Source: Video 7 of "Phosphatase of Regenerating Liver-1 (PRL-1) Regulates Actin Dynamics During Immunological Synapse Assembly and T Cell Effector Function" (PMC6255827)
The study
The authors examine PRL-1, a small dual-specificity phosphatase, in human CD4 T cells: its expression, its location at the immunological synapse (the contact a T cell makes with an antigen-presenting cell), and whether it has a role in actin behaviour and IL-2 secretion.

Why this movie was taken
It is part of the live TIRF microscopy of synapse-like contacts. Jurkat cells (human CD4 T cell line) co-expressing GFP-PRL-1 (green) and mCherry-β-actin (red, expressed from a speckle promoter) settle on glass coated with ICAM1-Fc, anti-CD3ε and anti-CD28, which stands in for the antigen-presenting cell. TIRF shows only fluorescence close to the glass (penetration depth 150 nm). Left: GFP-PRL-1; middle: mCherry-β-actin; right: merge. Clock in minutes:seconds, 00:00 to 09:32. The stated interval is 0.5 s, but many frames in the file are duplicates. Scale bar 5 µm.

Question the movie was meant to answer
Where are PRL-1 and actin at the contact between the T cell and the activating surface, and how, if at all, does each distribution change over time?

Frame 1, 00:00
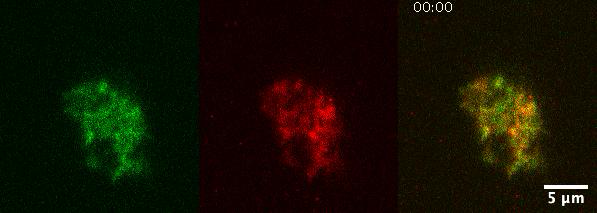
The system is a Jurkat CD4 T cell starting to build an immunological synapse on glass that imitates an antigen-presenting cell. Anti-CD3ε engages the T-cell receptor complex, anti-CD28 gives costimulation, and ICAM-1 binds the integrin LFA-1. In T cells generally, these signals drive Arp2/3-dependent actin polymerisation, so the cell spreads. Actin then flows inward from the edge and usually clears from the centre, leaving a peripheral ring. PRL-1 carries a prenyl anchor and a basic tail that hold it on plasma and endosomal membranes, and in Jurkat cells GFP-PRL-1 also has a soluble pool that exchanges with the membrane within seconds (PMC7793866). Its signal near the glass could come from any of these. The experiment asks where the phosphatase sits while actin reorganises.

The contact looks early and incomplete. The cell touches the glass over an irregular footprint about 10 µm across, with a ragged margin and a dark gap toward one end, where the membrane is probably still lifted beyond TIRF reach. Actin forms scattered patches, strongest along one flank, with no ring or cleared centre yet. PRL-1 is already present across much of the same footprint. The two overlap broadly, but part of that reflects shared membrane proximity. Their peaks differ: some spots near the margin are richer in PRL-1, while the flank patches are richer in actin, so PRL-1 does not simply mirror actin.

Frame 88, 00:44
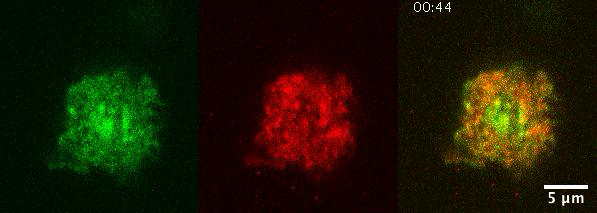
The T cell is now spreading and sealing its contact, and PRL-1 and actin begin to sort into different zones. In the first 15 s or so the margin still probes, changing shape and leaving clefts. One large cleft is still open at 00:29 and fills by about 00:32–00:34. The contact is now a rounder, nearly continuous disc 12–13 µm across with a ragged edge and one thin protrusion, seen from about 00:38. Receptor-driven actin polymerisation, with LFA-1 holding the membrane down, probably powers this, and actin now covers most of the disc as a patchy meshwork.

From about 00:22–00:29, PRL-1 gathers near the middle, while actin is relatively richer around it. PRL-1's own signal is brightest there, about twice its level nearer the edge, so actin thinning alone cannot explain the pattern. Endosomes moving up to the synaptic membrane could supply it, as could lateral movement within the membrane or exchange with cytosolic PRL-1; these frames cannot separate them. Actin still shows no clearly emptied centre, so PRL-1 enrichment appears before a mature ring.

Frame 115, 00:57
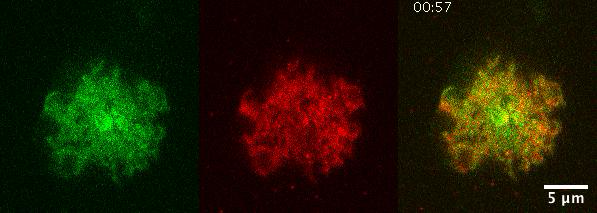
The T cell is now enlarging its synapse by pushing out separate lobes rather than advancing as a smooth disc. The thin protrusion disappears by about 00:48. Lobes then emerge, first on that flank by 00:50 and on the opposite flank by 00:55, widening the contact to about 14 µm and opening new clefts between them. Actin marks several lobe edges, and one lobe has an actin-rich rim around a dimmer interior. This fits local Arp2/3-driven polymerisation pushing the membrane out between new receptor and LFA-1 contacts, though the interior could also be slightly lifted off the glass.

Behind the lobes, the dense actin patches, including a streak beside the centre, fade into a finer, more even meshwork, probably as filaments turn over or actin is redistributed outward. Small actin-poor gaps appear near the middle, but no ring. PRL-1 keeps its compact central focus throughout, so this pool persists while actin remodels around it. PRL-1 also outlines the new lobes with actin, suggesting a second, membrane-associated pool that extends with the edge.

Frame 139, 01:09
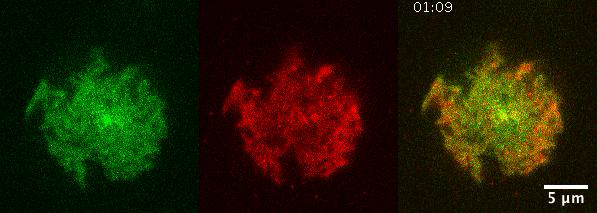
The T cell is now testing its lobes, keeping some and withdrawing others, so the synapse consolidates through cycles of protrusion and retraction. The rimmed lobe fades by 00:59 and is gone by 01:01, leaving thin actin spikes. Such rapid loss suggests it was weakly attached, which favours the earlier idea that its interior was lifted off the glass. New membrane refills that sector by 01:09, beside a remaining cleft. One lateral lobe extends about 2 µm further, while the opposite one withdraws or lifts around 01:03–01:05, and that flank then becomes smoother.

Actin thickens along this smoother flank, and a dense patch appears near its edge from 01:07, probably from renewed local polymerisation. PRL-1 reaches the persistent lobe but shows no matching peak in the new patch, so it does not simply track actin density. Its central focus remains, while actin strands still cross the middle: zones are diverging, but the actin centre has not cleared.

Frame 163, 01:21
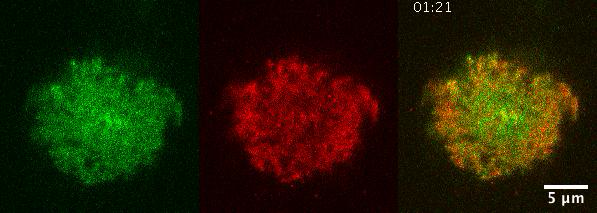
The T cell now fills the gaps between its lobes, turning a jagged footprint into a more continuous synapse about 18 µm across at its widest. The deep cleft narrows from about 01:15 and is largely closed by 01:19–01:21, leaving a small dark pocket where membrane is probably still off the glass. The older lateral lobe fades and its gap fills. On the opposite flank, a new actin-rich lobe pushes out nearly 2 µm from about 01:15 and curves into a hook, so spreading continues by local protrusion, probably driven by actin polymerisation.

Along that flank, the dense actin gathers into a band by 01:11–01:13, then spreads into a broader meshwork, consistent with filament turnover or redistribution. The strands crossing the middle become less distinct, and actin is now relatively richer in a wide outer zone, a step toward a ring but not a cleared centre. PRL-1 keeps its central focus, perhaps slightly more diffuse, and also enters the new lobe, where actin is relatively stronger. The two distributions therefore still overlap but have different emphases.

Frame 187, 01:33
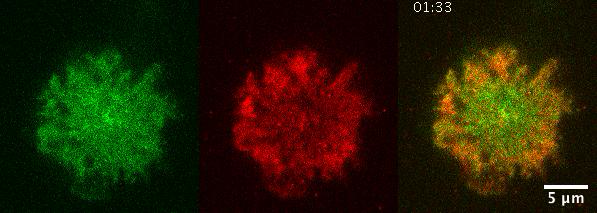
The T cell is now recycling its edge again: it withdraws the hooked lobe and pushes out elsewhere, so the synapse shifts shape rather than growing evenly. The hook dims through 01:25–01:27 and is gone by 01:29, leaving a narrow, actin-containing finger nearby that lengthens by 01:33. At another margin, a broad lobe advances roughly 2 µm. Its actin is dense until about 01:29, then thins as the lobe extends, suggesting its filaments are turning over or the lobe is lifting slightly. Much of the margin now breaks into radial ridges separated by clefts, probably actin-supported protrusions between weakly attached membrane.

Actin concentrates in these peripheral ridges, including a dense patch on the flank opposite the lost hook from 01:29, while the middle looks relatively dimmer. This strengthens the trend toward an outer actin zone, though the centre still holds actin. PRL-1 retains its central focus and faintly fills the finger and new lobe, but shows no matching peak in the dense patch.

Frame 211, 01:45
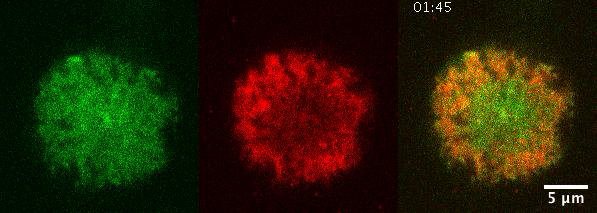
The T cell is now rounding up its synapse and sorting actin into a clear outer zone. The broad lobe that had been losing actin fades by 01:35 and is gone by 01:37, supporting the idea that it was thinly supported or lifting. The finger shortens to a stub, and as neighbouring clefts fill, the contact becomes a compact disc about 16 µm across.

Actin now forms a broad, uneven belt around a dimmer but still occupied centre, so this is an early ring-like pattern. On one flank the dense patch breaks up from about 01:39, and its bright material ends up 1–2 µm farther inward by 01:43–01:45, while membrane fills in outside it. This fits retrograde actin flow from a polymerising edge, though local disassembly and reassembly could look similar.

PRL-1 remains relatively enriched over the actin-poor middle, but its focus looks weaker and broader. A small PRL-1-rich spot also appears at the margin by 01:43, so the peripheral pool persists.

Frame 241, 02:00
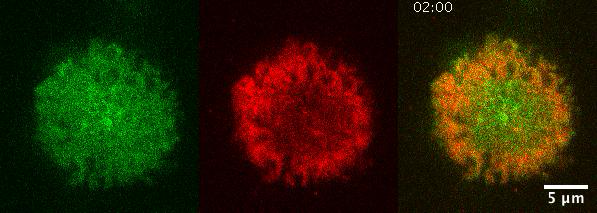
The T cell has now organised its synapse into a fairly continuous actin ring while it finishes spreading. The contact gains about 8% in area, mostly by 01:52, and then holds at about 235 µm², a disc some 17 µm across. Actin forms a belt roughly 3–4 µm wide around a broad, dimmer centre that still holds some actin, so clearing is partial. In T cells generally, Arp2/3-driven assembly at the edge, combined with inward flow and disassembly farther in, maintains such a ring. Here the edge keeps remodelling: one actin-rich lobe advances about 1.5 µm, mainly from 01:52 to 01:55, while the ridge beside it withdraws. A thin arched lobe nearby collapses by 01:55, and the opposite flank rounds out as its notch fills. Radial clefts persist, so the margin still advances in small sectors.

PRL-1 spreads through the ring but dominates over the actin-poor centre. Its compact focus there holds almost the same position from 01:45 to 02:00, varying in contrast and briefly weakest around 01:51, among fainter neighbouring clusters. A focus that stays in place this long fits a tethered endosome or a stable membrane cluster better than a series of brief arrivals. The PRL-1-rich marginal spot is gone by 01:50, so it was transient.

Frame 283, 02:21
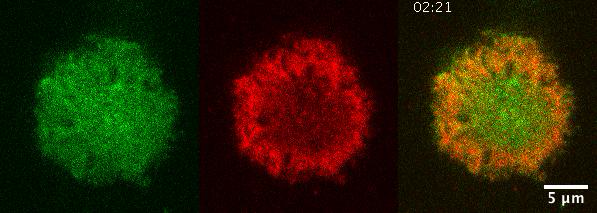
The T cell is now in a near-steady state: its synapse stays about 17 µm across while the actin ring keeps rebuilding. This suggests that edge assembly is roughly balanced by withdrawal, inward flow and disassembly. Neighbouring ridges join around some clefts, leaving dark pockets inside the ring. One is distinct at the ring's inner edge by 02:14 and persists, and a narrow cleft on another flank is largely enclosed by 02:21. Both PRL-1 and actin are low in these pockets, so the membrane there is probably lifted off the glass. One small lobe containing both proteins appears by 02:18, so local probing continues.

The centre differs from the pockets: actin is dim but PRL-1 remains strong, so the membrane is still close to the glass and actin is selectively depleted. The dense flank of the ring narrows, sharpening this boundary. PRL-1's long-held central focus fades by about 02:12. Meanwhile a different PRL-1 cluster, nearer the ring, builds from 02:03 and is the most distinct one by 02:18, without an actin peak. PRL-1 therefore shifts emphasis between separate clusters within a broad central enrichment.

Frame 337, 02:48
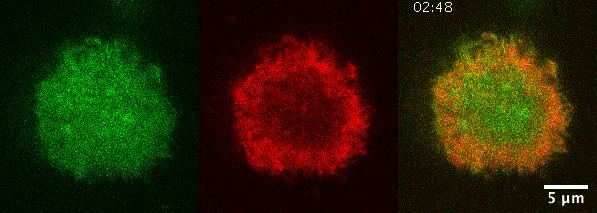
The T cell is now refining its synapse into a smoother actin ring without enlarging the contact. The ring still surrounds a broad actin-poor centre, but its inner boundary is more even by 02:48. The pocket at its inner edge persists to about 02:39, then fades and is gone by 02:48. PRL-1 fills in there too, suggesting that lifted membrane has settled back onto the glass. A distinct PRL-1 spot then stands close to that site from about 02:42. Inward actin flow and disassembly probably maintain the centre, which still holds weak actin signal.

The edge stays active in one sector, where thin, curved ridges carrying both proteins form from 02:26 to 02:34 and then rearrange. By 02:44–02:48 actin thins in that outer sector while PRL-1 remains, so PRL-1 is not restricted to dense actin. On the opposite flank, a small lobe withdraws after 02:30 and the margin smooths.

PRL-1 spans the whole contact and rises only gently toward the middle, about 1.3-fold, so it dominates over the centre largely because actin is low there. Its brightest cluster, at the rim of the actin-poor zone, stays detectable throughout and shifts less than 1 µm. That persistence fits a tethered vesicle or membrane cluster rather than repeated brief docking.

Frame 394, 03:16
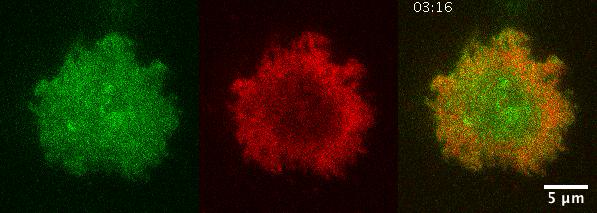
The T cell is holding its synapse size while its edge returns to lobed probing and its PRL-1 resolves into distinct clusters. On one flank an actin-rich ridge lengthens by 02:53 and curls into a loop around a dark pocket by 02:58. The pocket then shrinks by 03:16, consistent with lifted membrane settling onto the glass. A neighbouring sector advances as a blunt lobe by 03:16, and another lobe appears on the far flank, so the smoother margin at 02:48 was temporary. Local actin assembly probably drives these protrusions, with both proteins entering them.

The actin ring persists, but it broadens inward on the far flank, leaving a somewhat smaller, off-centre actin-poor zone. Within that zone PRL-1 forms a few clusters that last through the interval, one near the middle and one toward the rim. The PRL-1 spot inside the ring brightens by 03:02 and creeps toward the centre by a few tenths of a micrometre, at roughly 0.4 µm/min. A coherent inward creep suggests that a vesicle or membrane cluster is being carried slowly rather than simply held in place. It also shows that PRL-1 clusters are not confined to actin-poor membrane.

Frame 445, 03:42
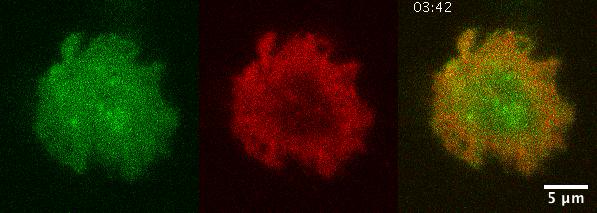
The T cell keeps its synapse about the same size by exchanging one protrusion for another, while one PRL-1 cluster travels inward through the actin ring. One flank lobe extends into a loop around a dim interior by 03:25, then fades and is gone by 03:38. Like earlier rimmed lobes, it was probably poorly attached. In the neighbouring sector, a thin finger emerges by 03:34 and thickens into a club containing both proteins by 03:42, consistent with new local actin assembly. Elsewhere a cleft fills, while a small pocket low in both proteins opens in the ring by 03:25 and persists, probably lifted membrane.

The ring looks smoother and less contrasted, but focus softens over this interval, so this is not good evidence that actin has redistributed. The ring and its partly cleared centre both remain.

PRL-1 still dominates over the centre, in a few lasting clusters. The spot inside the ring moves about 0.5 µm closer to the centre, now at about 1 µm/min. That direction fits cargo carried by inward actin flow or along microtubules, though neither is labelled separately here. PRL-1 also brightens briefly near the base of the collapsing lobe around 03:34, possibly as membrane gathers there.

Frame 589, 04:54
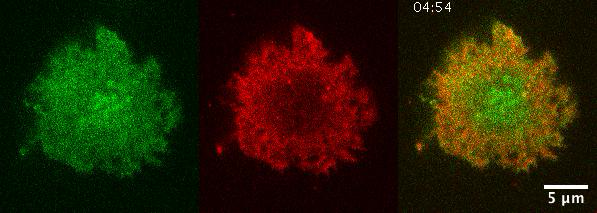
The T cell keeps its actin ring while cycling its edge through retraction, fine spikes and new lobes, so the synapse stays about 16–17 µm across. The club detaches from view and is gone by 04:06, replaced by thin radial spikes. The contact looks rounder around 04:18. A pointed protrusion then forms by 04:30 and withdraws by 04:54, leaving an isolated actin-rich spot with a faint PRL-1 trail, probably a retraction fibre still stuck to the glass. Elsewhere, spikes give way to a broad actin-rich lobe containing both proteins, consistent with branched assembly filling between bundles. Small actin foci stand at the ring's inner boundary, one holding its place from 03:54 to 04:54.

PRL-1 concentrates steadily over the actin-poor centre: the centre rises from about 1.3 to 1.5 times the outer zone between 03:54 and 04:54, while actin there stays low. By 04:54 this zone resolves into several puncta around a small dim core. The PRL-1 spot travelling through the ring dims for a time but continues inward by about 1 µm, to about 2.7 µm from the centre. Not all clusters go that way: another moves outward by about 1 µm before 04:12 and fades. PRL-1 gathering is therefore mainly, but not uniformly, directed to the centre.

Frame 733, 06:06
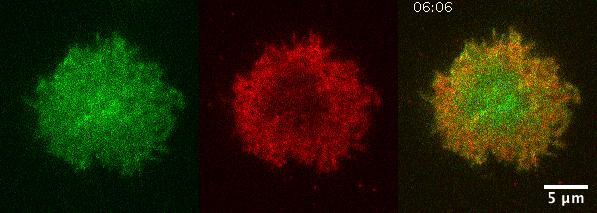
The T cell maintains a mature, ring-like synapse by replacing broad lobes with short spikes, while the contact stays about 16–17 µm across. The actin-rich lobe persists to 05:06, then frays and pulls back by 05:30, leaving fine actin-containing spikes there by 05:54–06:06. A rounded lobe on the opposite side is present at 05:06 but gone by 05:18, and a thin finger seen at 05:54 has withdrawn by 06:06. The isolated, probably stuck fragment disappears by 05:06. Area falls by nearly 10% as the lobes go and then partly recovers, so withdrawal and edge assembly still roughly balance.

The actin ring and its dim centre persist, though the inner boundary shifts and is uneven. The actin focus at this boundary stays in place and brightens from about 05:24, and a second one settles elsewhere on the boundary by about 05:42 and also holds still. Fixed positions favour anchored assembly sites over filaments carried in by flow. Neither has a matching PRL-1 peak.

PRL-1 holds its central enrichment at about 1.5-fold. Its puncta vary in brightness, one being brightest near 05:06, but they keep a loose circle around a small dim core. The travelling PRL-1 spot moves to about 2.2 µm from the centre, so the central group is probably being fed from the ring.

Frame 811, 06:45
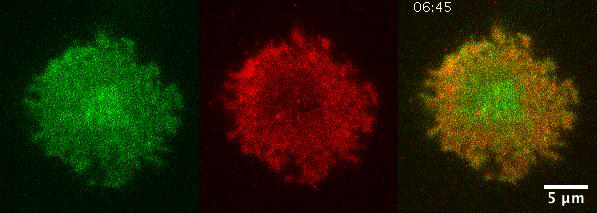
The T cell now swaps its short spikes for rounded, actin-rich lobes, so the synapse grows slightly, to about 17–18 µm across. At one margin, a fragment containing both proteins appears beyond the edge at 06:26. Actin-rich knobs form there by 06:32–06:38 and merge into a lobe by 06:45, as if membrane touches down ahead of the main contact and the gap then fills. A knob on the opposite margin persists from 06:32. Actin also thickens along one flank from 06:32, probably through renewed edge assembly, with no matching PRL-1 peak.

The ring becomes more even and its inner boundary softer, partly because focus softens, but the centre remains actin-poor. Of the two anchored actin foci at that boundary, one disappears between 06:18 and 06:24, after some minutes in one place. The other brightens to a peak around 06:18–06:36 and stays nearly fixed to 06:45. Such sites therefore persist for minutes but end within seconds. PRL-1 shows no matching peak at the remaining focus.

PRL-1's central enrichment stays level at about 1.5-fold; its puncta only blur as focus softens. The PRL-1 spot that came in through the ring reaches about 1.7 µm from the centre and joins the central group by 06:45.

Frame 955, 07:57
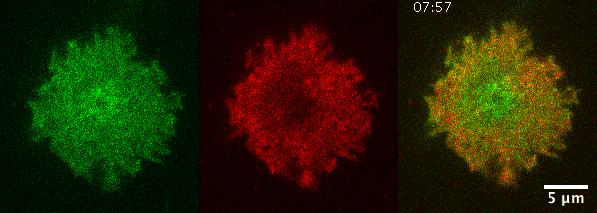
The T cell now sharpens the division of its synapse into an actin ring and an actin-poor centre, while its edge shifts from broad lobes to radial spikes. The lobe that formed by 06:45 withdraws by 06:57, as a dense actin lobe spreads on another flank. By 07:09–07:21 that lobe splits into small knobs and arches, which become narrow, actin-containing spikes by 07:45–07:57. The contact dips by about 6% in area around 07:45, then recovers to about 17 µm across, so withdrawal and assembly remain balanced.

The actin focus at the ring's inner boundary stays clear to about 07:18 and then weakens sharply, leaving at most a faint remnant, so it was long-lived but not permanent. The centre looks most clearly depleted around 07:33–07:57, probably through inward flow and disassembly.

PRL-1 keeps its central enrichment, and its puncta again stand out as a ring about 2 µm wide around a small dim core, clearest from 07:24 to 07:57. Two puncta in this ring hold nearly the same places throughout; one is the spot that came in from the actin ring, which has now stopped about 1.5 µm from the centre. Actin is low in the core too, so membrane may be lifted there; vesicles gathering around a docking site are another possibility.

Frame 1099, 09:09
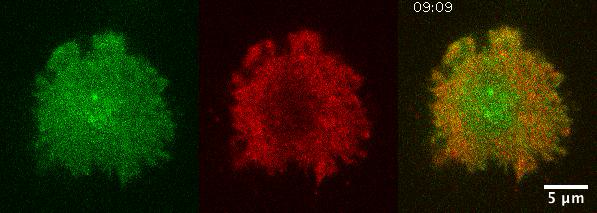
The T cell holds its actin ring and actin-poor centre while its edge shifts from spikes back to lobes, so the synapse stays about 16–17 µm across. A marginal knob is gone by 08:09, as an actin-rich finger appears beside it and then shortens. The contact is rounder, with short spikes, by 08:33. Rounded lobes containing both proteins follow by 08:57, probably from renewed branched assembly. By 09:09 one has withdrawn, another has narrowed to a point, and a third has become an arch around a dim pocket, probably lifted membrane.

The depleted centre looks broader and more evenly bounded from 08:45, though weak actin remains. A small actin focus just inside the ring persists from 08:33 to 08:57, then fades; it lies within about 0.5 µm of the earlier long-lived one, so this site may have been reactivated.

PRL-1 keeps its central enrichment at 1.5–1.6-fold with the same two bright puncta. They and the dim core blur between about 08:39 and 09:03 because focus softens, and are distinct again by 09:06–09:09, without an actin peak. This favours stable PRL-1 structures at the centre over repeated new docking.

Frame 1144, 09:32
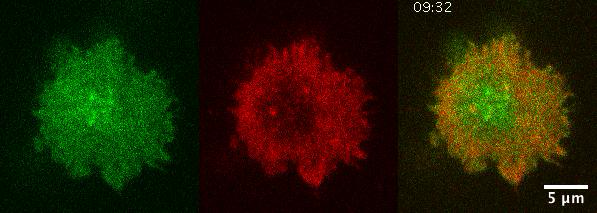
The T cell ends the movie still rebuilding its edge around a stable actin ring, with the synapse about 16–17 µm across. The arched lobe loses its actin from about 09:20 and is gone from that channel by 09:28, while a faint PRL-1 haze remains there to 09:32. Membrane probably lingers near the glass after its actin support is lost. The neighbouring lobe shortens into fine, parallel actin ridges, probably bundles exposed as it retracts. On the opposite margin, the pointed remnant widens into a blunt lobe containing both proteins, consistent with branched assembly.

A new actin focus appears inside the ring by about 09:20, brightens severalfold by 09:24 and stays fixed, with at most a weak PRL-1 signal. It lies about 1 µm from the site of the earlier foci, so assembly recurs in that region.

PRL-1's two compact puncta persist to the end, with fainter clusters around the small dim core between them. Over the whole movie, PRL-1 spans the contact but keeps concentrating where actin is low, partly by the inward travel of clusters from the ring. That shows diverging distributions, not that PRL-1 causes the clearing.

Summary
A Jurkat T cell builds a synapse when anti-CD3ε and anti-CD28 trigger signalling and ICAM-1 binds LFA-1. In T cells generally, actin assembly then pushes the edge outward, while inward flow and disassembly thin the centre. Here the cell first touches the glass over an irregular patch about 10 µm across, with scattered actin and broadly overlapping PRL-1 (00:00). It seals this into a disc by 00:44, with PRL-1 already gathering near the middle. It then spreads by extending and withdrawing separate lobes, and nearly triples its area, from about 85 to 235 µm², by 01:52. Actin becomes an early belt by 01:45 and a fairly continuous ring by 02:00, though the centre always retains some actin. From then on the contact stays about 16–18 µm across while lobes, arches and spikes replace one another. After 04:00 its area rises and falls by roughly 5–7% about once a minute, so edge growth and withdrawal balance only on average. PRL-1 spans the contact throughout. Over the actin-poor centre it forms lasting puncta, one of which travels in from the ring between about 02:30 and 06:45; they are still present at 09:32.

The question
The movie answers this partly. It shows the distributions clearly for one cell: PRL-1 and actin overlap at first contact (00:00), then diverge. PRL-1 is centrally enriched by 00:22–00:44 and at 01:21, before the actin ring forms. Actin is ring-like at 02:48, 06:06 and 09:32, while PRL-1 remains across the contact, including the ring and new lobes. PRL-1's central excess falls from about twofold at 00:48 to 1.3-fold around 02:48–03:54, when its central dominance mainly reflects low actin. It then recovers to about 1.5-fold by 04:54 and stays there to the end. In this study's CD3ζ movies, PRL-1 is likewise about 1.3–1.5 times brighter over the CD3ζ-rich area than elsewhere in the contact. The movie cannot separate plasma-membrane, vesicular and cytosolic PRL-1, exclude general membrane proximity, or show that PRL-1 affects actin.

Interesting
One PRL-1 cluster moves from about 4.8 to 1.7 µm from the cell centre in four minutes (02:30–06:45), at roughly 0.7 µm/min, then stops. Central puncta, including this one, surround a small dim core from about 04:45 onward. This resembles delivery of endosomes or receptor clusters to the synapse centre. PRL-1 has been reported to reach the synapse in recycling endosomes (PMC7177812). I am confident of the movement, but unsure what carries it. CD3ζ or Rab11 co-imaging, with latrunculin or nocodazole, would test this.

Small actin foci near the ring's inner boundary hold their places for minutes: one from about 02:06 to 06:18, another from 05:42 to 07:18, and one from 09:20 near the second site. They could be anchored assembly sites. WASP-dependent foci are known in primary T cells but were reported absent from Jurkat cells (PMC4355629, PMC6898998), so these may be something else. I am fairly sure they are anchored, but unsure of their identity. Imaging WASP and Arp2/3, with CK-666 inhibition, would test this.

Arched lobes with dim interiors often collapse, as at 03:25–03:38, and the last loses actin while a PRL-1 haze remains (09:20–09:32). Poor adhesion may doom them, with membrane outlasting its actin support. Confidence is moderate for the pattern, low for the cause. Interference reflection imaging with LFA-1 labelling, at varied ICAM-1 densities, would test it.

